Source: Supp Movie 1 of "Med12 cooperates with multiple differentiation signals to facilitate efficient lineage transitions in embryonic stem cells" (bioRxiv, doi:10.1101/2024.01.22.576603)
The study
The authors use cultured mouse embryonic stem cells, wild type or mutant for the Mediator subunit gene Med12, to study gene expression and differentiation. Doxycycline (dox) switches on a GATA6-mCherry transgene; dox is then washed out and cells are left in N2B27 medium to become epiblast (Epi) or primitive endoderm (PrE).

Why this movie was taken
To follow the transgene in living cells and then stain the same cells for fate markers. Top block: wild type; bottom block: Med12 mutant. Upper row of each, left to right: brightfield (BF), H2B-Cerulean (blue, nuclei), GATA6-mCherry (red), merge of the two. Lower row, seen at the end, after fixation: Hoechst (cyan, nuclei), NANOG (green, Epi marker), SOX17 (magenta, PrE marker), NANOG/SOX17 merge. "+ dox" marks induction, stated as 8 h for mutant and 4 h for wild type, followed by 20 h of differentiation. Widefield, one image per 10 min; printed clock 00:00 to 28:00 h. Scale bar 50 µm.

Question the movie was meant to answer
How does GATA6-mCherry signal change over time in cells of each genotype, and how does it relate to the markers each cell shows at the end?

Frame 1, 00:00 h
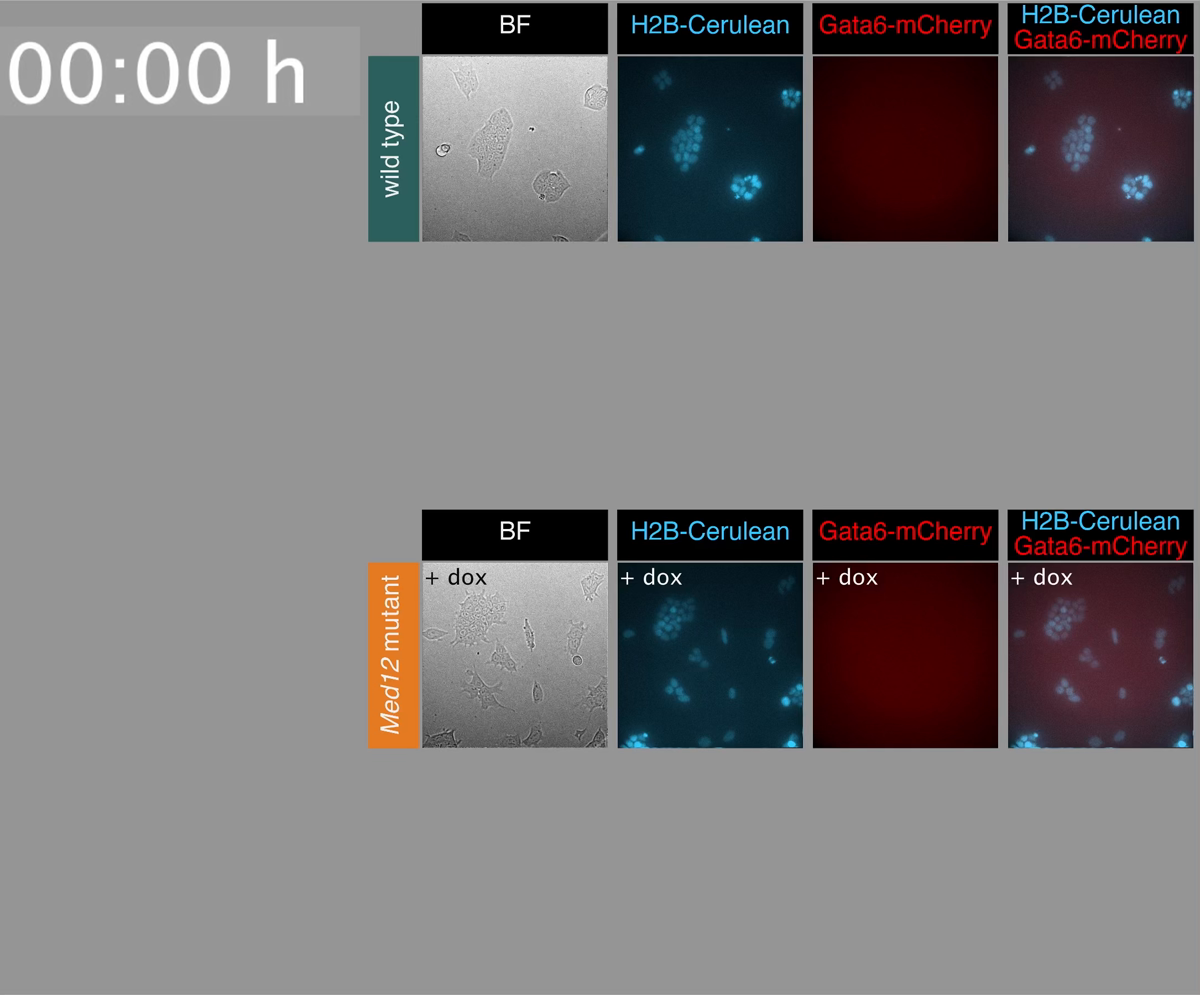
Mouse embryonic stem cells are poised between two fates of the blastocyst's inner cell mass. NANOG sustains the epiblast programme, while GATA6 drives primitive endoderm and, from other work, represses NANOG; FGF4 released by epiblast-like cells helps neighbours adopt or keep the endoderm fate. Here doxycycline supplies a pulse of GATA6-mCherry, and after washout the cells' own network must resolve the fate, read out by NANOG and SOX17. MED12 belongs to the Mediator kinase module, which links transcription factors to RNA polymerase II, so its loss could alter both transgene induction and the response to GATA6. The mutant's longer induction, 8 h against 4 h, probably compensates for weaker or slower expression.

At present neither genotype has detectable GATA6-mCherry: the channel holds only diffuse background, with no nuclei standing out. Mutant cells are already in dox, but transcription, translation and mCherry maturation take time; wild-type cells are not yet induced, presumably so that both pulses end together. H2B-Cerulean marks nuclei at uneven brightness, so reporter level already varies between cells. Wild-type cells sit mostly in compact, smooth-edged colonies, whereas many mutant cells are spread, with pointed protrusions, or isolated and spindle-shaped. This could reflect altered adhesion or cell state, but one field per genotype cannot establish it.

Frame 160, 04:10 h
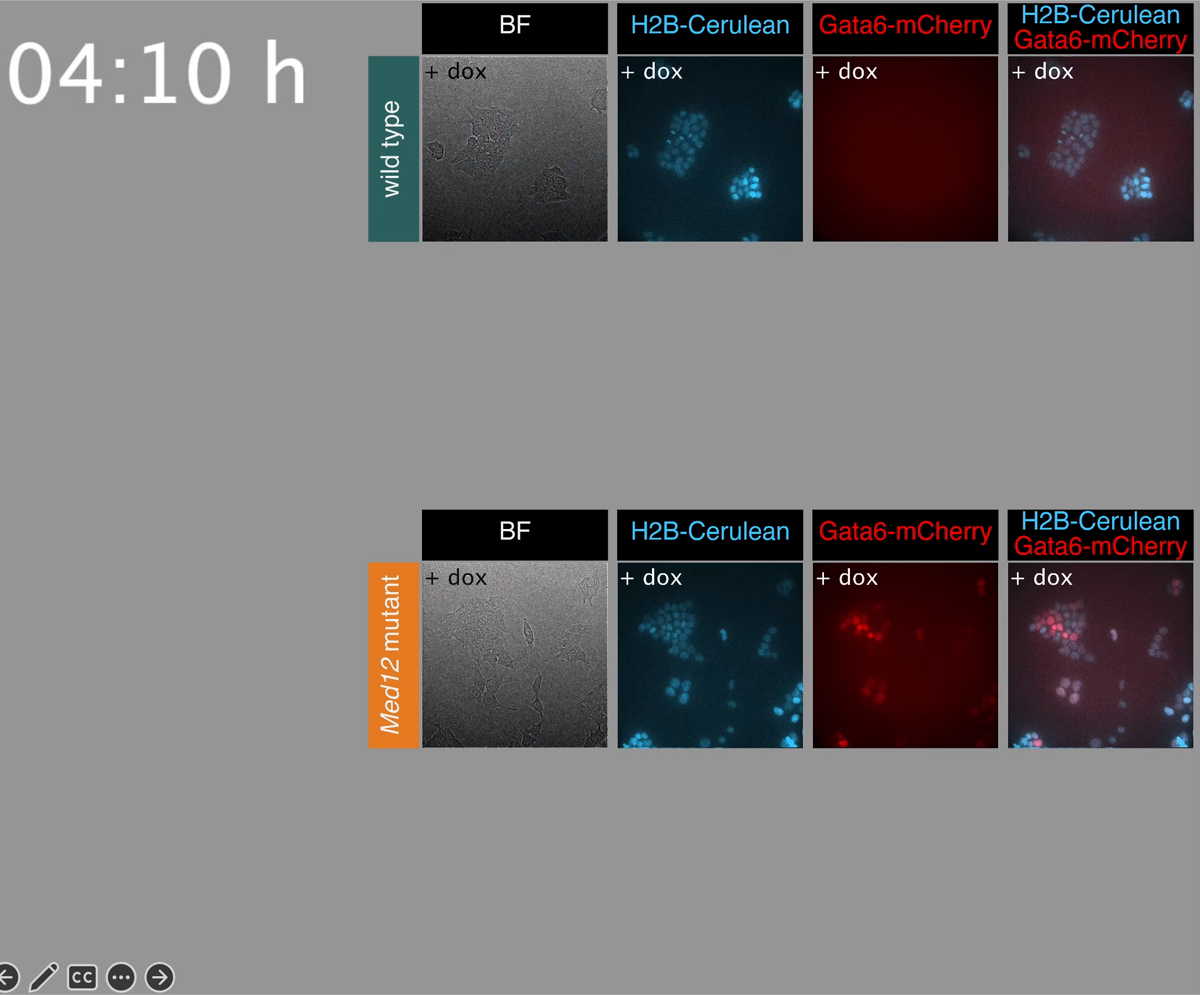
Med12 mutant cells are now making GATA6-mCherry, so the transgene can be induced without normal MED12. The first faint nuclei appear in the large colony by about 02:10, several are distinct by 02:40–03:20, and signal is stronger now. This lag of about two hours probably combines transcription, translation and mCherry maturation with the time needed to exceed background.

Induction is uneven: a cluster of nuclei in that colony is bright while many colony-mates sharing the same medium are dim or dark, and a nearby four-cell group is uniformly dim. A little over half of the mutant nuclei are clearly above background. Grouped expression could reflect sister cells inheriting a similar promoter state, though cell movement or local environment could contribute. H2B-Cerulean brightness does not predict mCherry level, arguing against a general difference in protein output.

Wild-type cells have only just received dox and remain negative, supporting the staggered schedule; induction speeds cannot yet be compared. Both genotypes keep cycling: compact, bright chromatin consistent with mitosis appears in the wild type around 02:00–02:40 and in the mutant around 02:40–03:20, there with rounded cells, and the larger wild-type colony gains nuclei.

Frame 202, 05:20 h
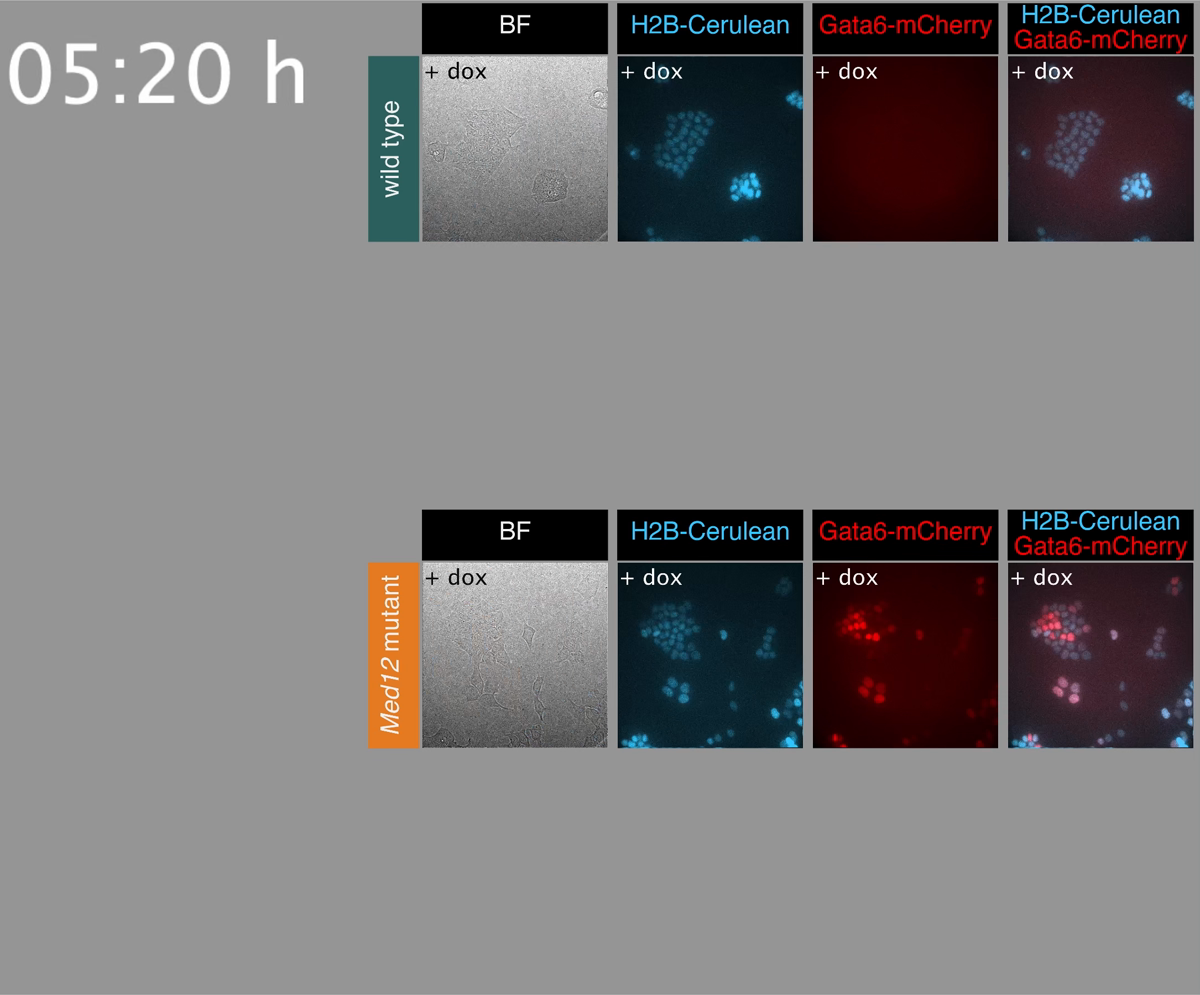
Med12 mutant cells are still accumulating GATA6-mCherry, so synthesis and maturation of the fusion protein are outpacing its loss. Much of the gain is in cells that had already responded: the bright cluster in the large colony intensifies, and the four-cell group rises from dim to clearly positive nuclei. Dimmer colony cells also creep up, so roughly two thirds of mutant nuclei are now clearly above background, against a little over half at 04:10. Some of the unevenness is therefore timing or slow build-up. Other cells, including a few isolated spindle-shaped ones, remain dark after more than five hours in dox; these may carry a silenced or poorly responsive transgene, or may simply be slower still.

Wild-type cells show no clear nuclear mCherry about 1 h 20 min into their own induction. Mutant cells were also negative at that stage, so this does not yet separate the genotypes. The wild-type colony continues to cycle: compact, bright chromatin figures appear in different cells between 04:10 and 04:50 and disappear within tens of minutes, as expected of mitosis.

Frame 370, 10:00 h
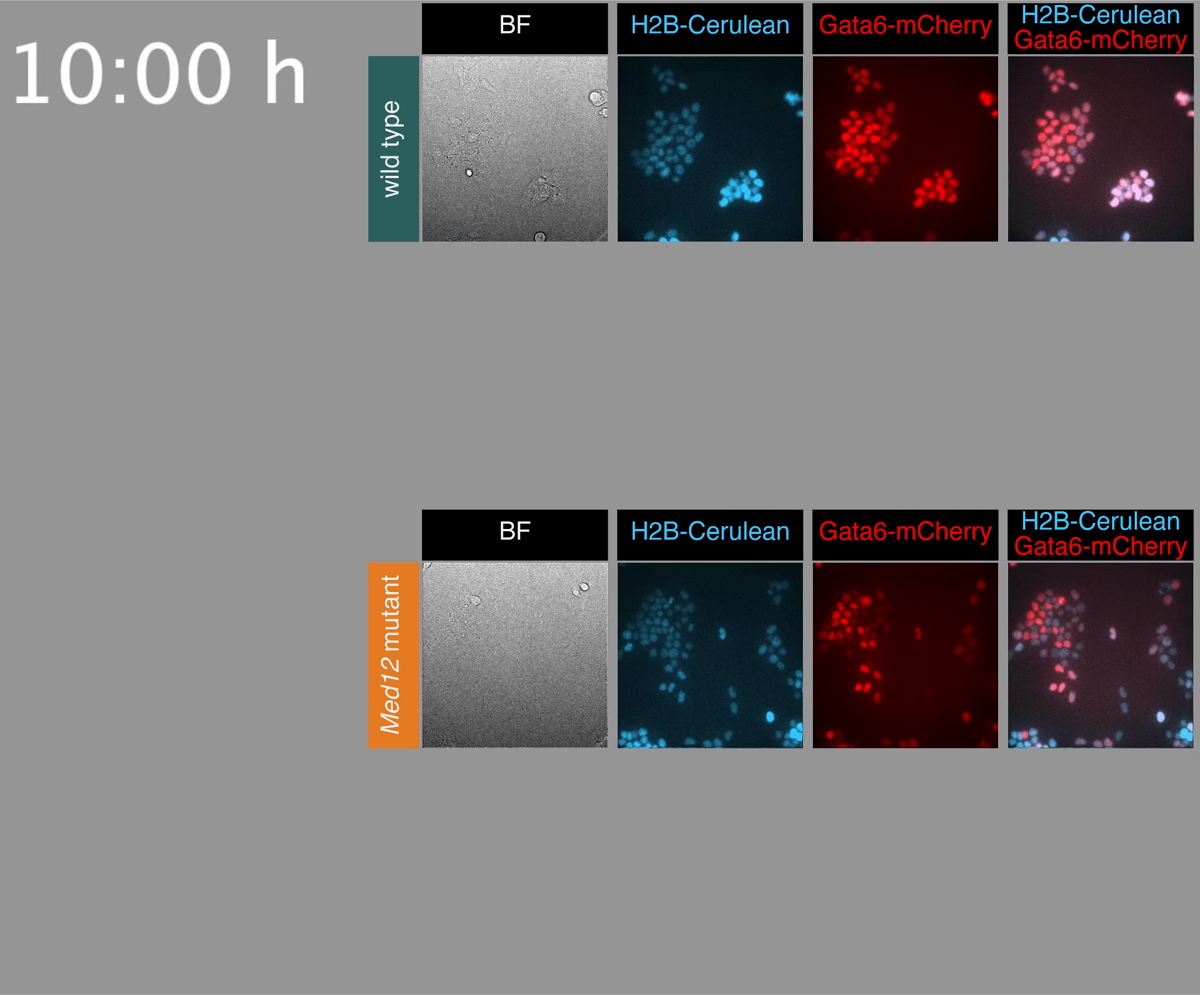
Wild-type cells have now turned on GATA6-mCherry in essentially every visible nucleus, though at varying levels. The first faint nuclei appear by about 05:50, less than two hours after dox, a lag close to the mutant's two hours; what differs is the climb. After about 4 h in dox the typical wild-type nucleus is several-fold brighter than the typical mutant nucleus was at 4 h, and still about twice as bright as mutant nuclei after their full 8 h, assuming both are displayed on one scale. Slower accumulation therefore explains the mutant's longer pulse better than a late start.

Mutant cells do keep gaining from 05:20 to 08:00: typical nuclear signal nearly doubles, and most cells of the large colony become at least weakly positive. About 15% stay near background, notably some isolated spindle-shaped cells, so a non-responding minority exists as well. Whether MED12 loss or this clone's transgene is responsible cannot be told here.

The dox label disappears just after 08:00. Mutant signal peaks about then and eases slightly by 10:00, whereas wild-type nuclei brighten until about 10:00, probably because more mRNA and immature mCherry remain in them.

Both genotypes also loosen: wild-type nuclei spread apart, and the mutant four-cell group divides around 07:40–08:00 and strings out. GATA6 may weaken adhesion, but the medium change could do the same.

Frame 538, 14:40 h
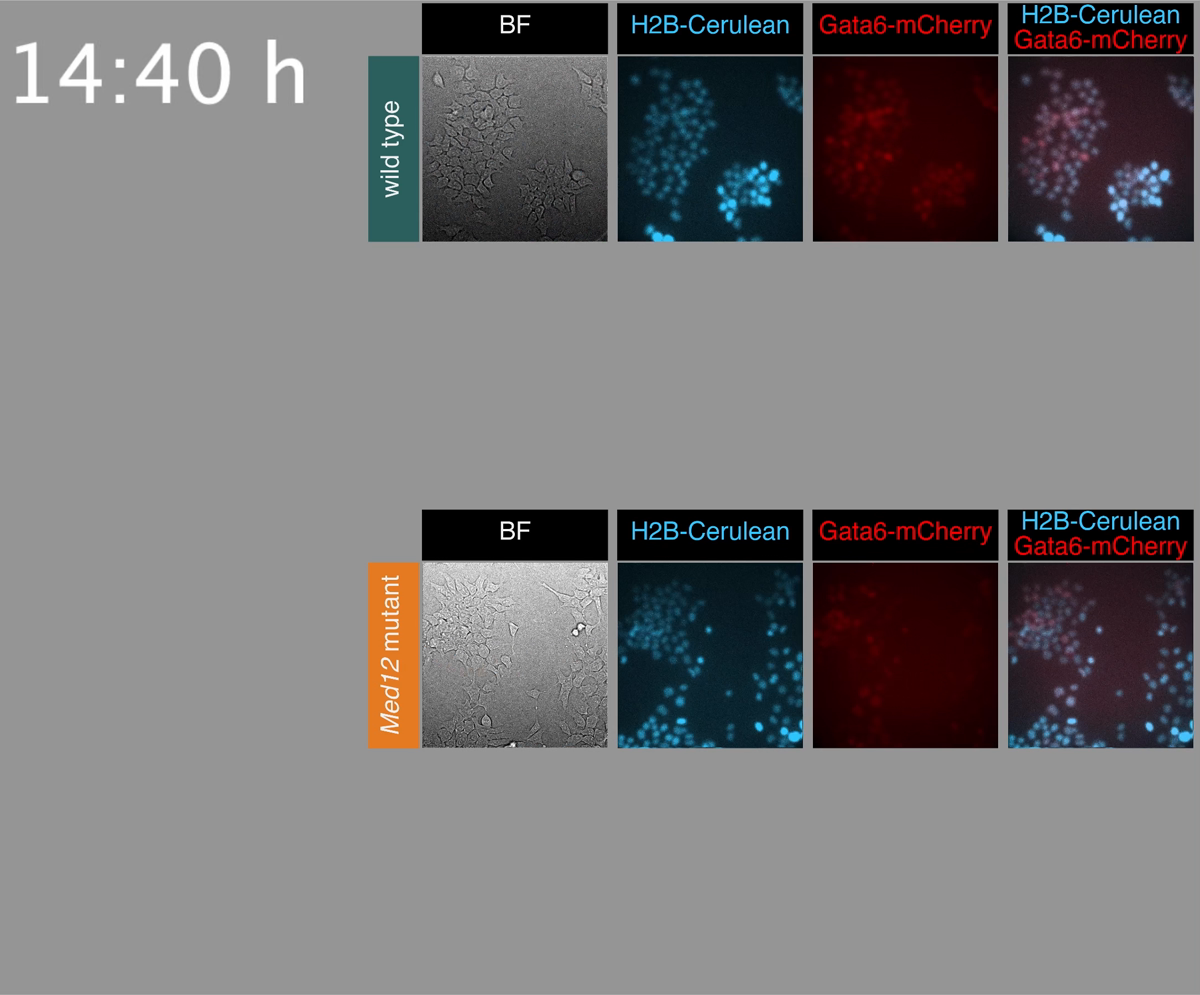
Both genotypes are now clearing the GATA6-mCherry pulse, so from here fate depends increasingly on whether cells have switched on their own endoderm genes. Wild-type signal begins to fall soon after 10:00, about two hours after washout, as the remaining transgene mRNA presumably runs out; the mutant's decline, slight since 08:00, steepens at the same time. Both then lose about half their signal every 2 to 2.5 h, so there is no sign that MED12 loss changes GATA6-mCherry turnover; the mutant gets closer to background sooner because it started lower. By 14:40 wild-type nuclei are faint, with a few brighter ones left in the larger colony, and mutant signal persists weakly in part of the upper colony and the cells below it.

Dilution by division contributes but cannot explain the whole loss: wild-type nuclei in the field increase roughly 1.7-fold while typical nuclear signal drops about five-fold. GATA6 degradation probably dominates, since mCherry alone is usually stable; bleaching may add to it. H2B-Cerulean persists, so the cells are not simply lost.

Colonies stay loose and keep spreading, with angular cells in both genotypes, as the transgene fades. That fits a lasting response to GATA6 or to N2B27. The fading reporter cannot reveal endogenous GATA6 or fate.

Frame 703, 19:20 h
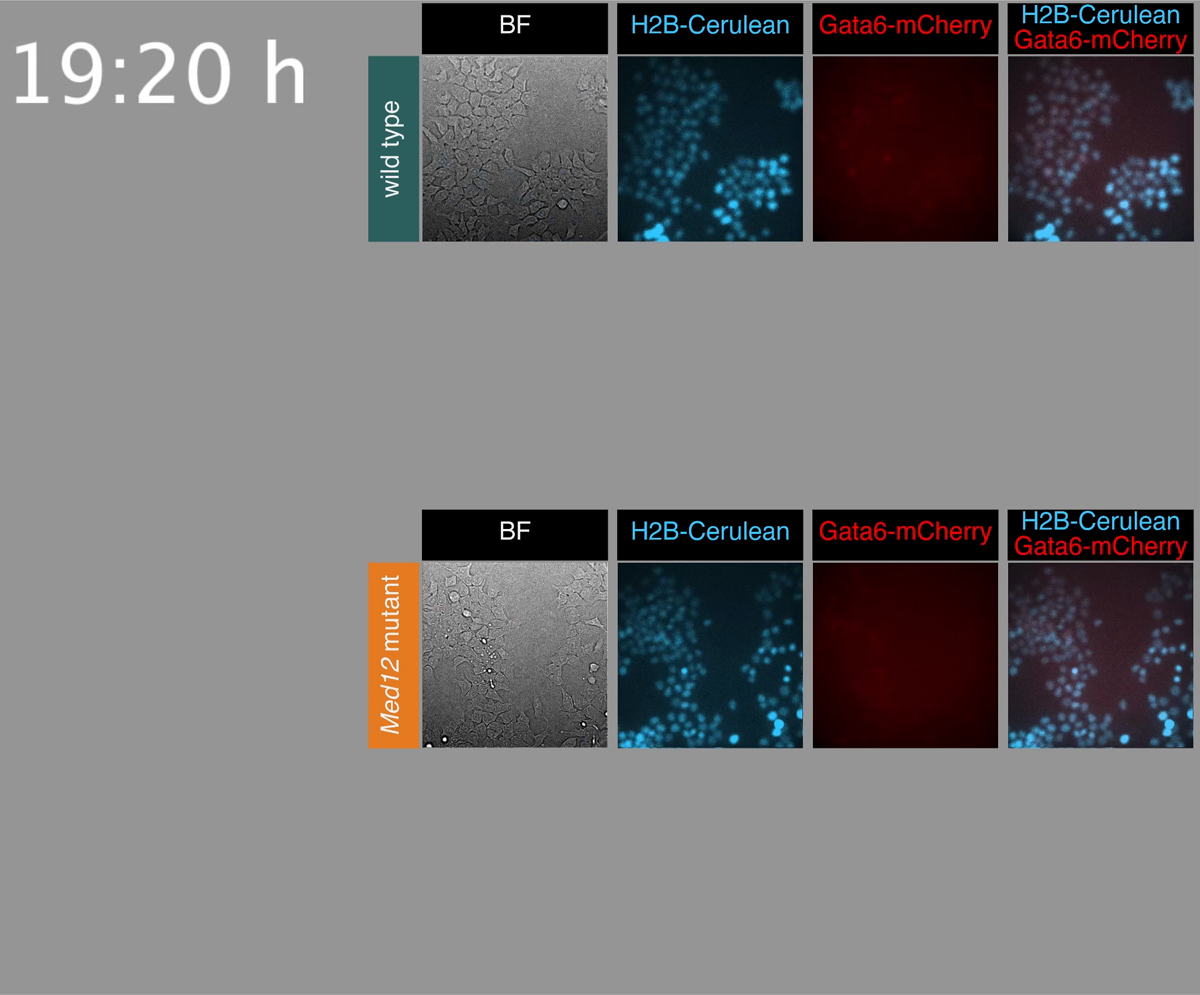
Both genotypes have now almost finished clearing the GATA6-mCherry pulse, leaving fate to the cells' own regulators. Wild-type nuclear signal is weak by 16:00, close to background by about 18:00, and limited to a few faint nuclei at 19:20, some 11 h after washout. In the mutant only about a tenth of nuclei are still detectable at 16:00, mainly in the upper colony and the cells below it, and almost none by about 18:20. Both genotypes therefore end with a transient input, and any SOX17 found later would have to be sustained without much transgenic GATA6. No marker yet shows whether that switch has occurred.

The cells meanwhile multiply and spread. The compact wild-type colony loosens and extends toward its larger neighbour, while mutant nuclei fill the gap between the upper colony and the cells below. Division and migration probably both contribute. Spreading outlasts the visible pulse, so it does not need continued high transgene levels. Round, refractile cells come and go in both genotypes, consistent with mitotic rounding, but some small refractile bodies in the mutant could be dying cells.

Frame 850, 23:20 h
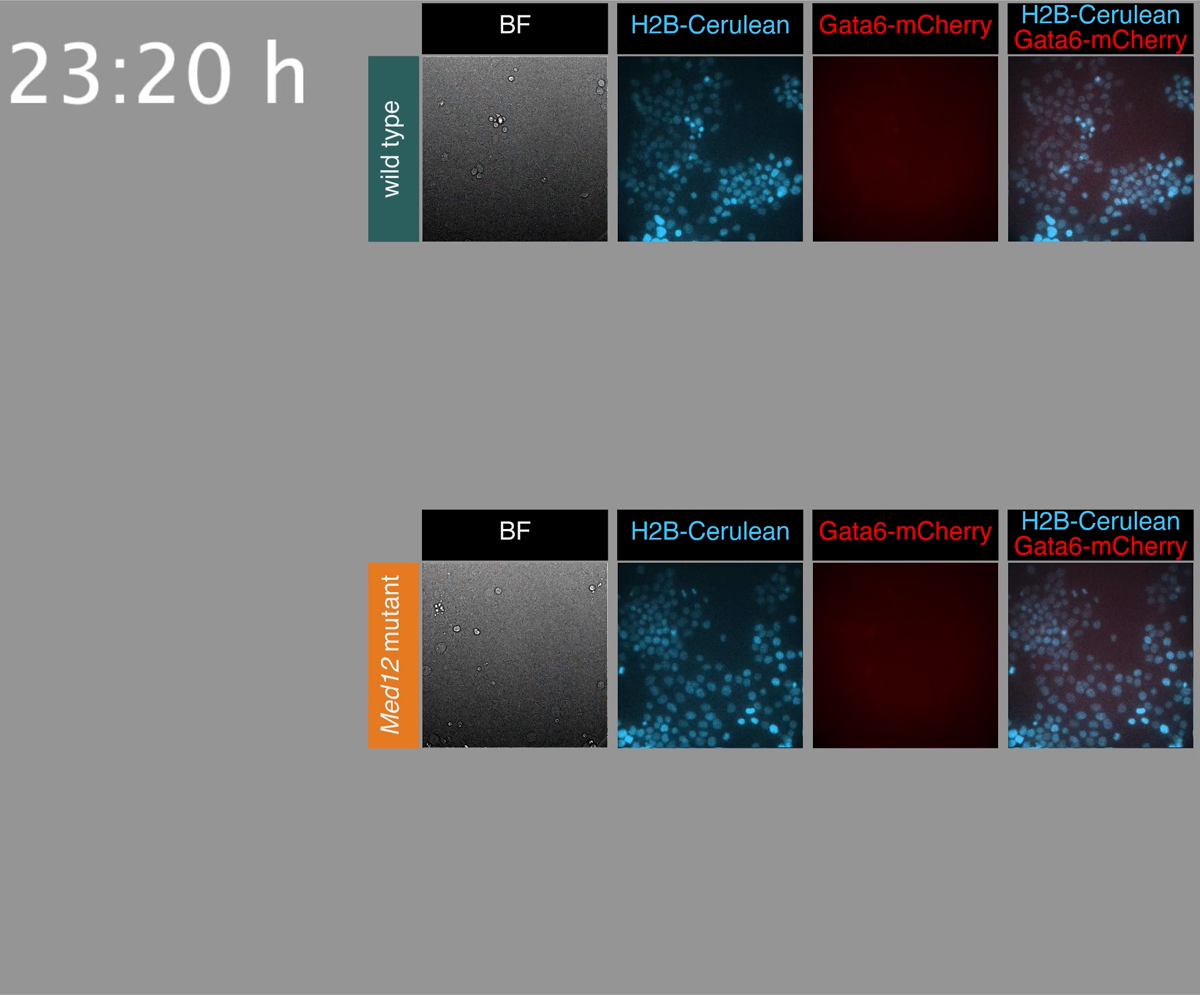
Both genotypes now continue differentiating with little or no detectable transgenic GATA6: mCherry stays at background, with only the faintest wild-type traces early in the interval. Any endoderm programme present must rest on endogenous regulators, which these reporters do not show.

Wild-type cells go through a burst of rounding. A dozen or so refractile cells at 20:00 become about three times as many by 21:20–22:40, some in pairs. Because nuclei persist and remain numerous, much of this is probably mitosis, perhaps partly synchronised by the earlier medium change, though a slow focus drift may reveal some loose cells that were there before. A clump of small refractile bodies in the upper colony behaves differently: it is present by about 21:40, over a blurred patch of strong H2B signal, and is still there at 23:20, when sharper focus resolves that patch as small, intensely H2B-bright nuclei. Persistence well beyond a typical mitosis makes dying cells likelier there, although successive mitoses cannot be excluded. The apparent loss of flat cells at 23:20 is the same focus change, since their nuclei are still there.

Mutant cells round less conspicuously, yet they divide: beside the upper colony one large round cell becomes a touching pair between about 23:00 and 23:10. Their nuclei occupy more of the space between groups. One field per genotype cannot establish a difference in proliferation or survival.

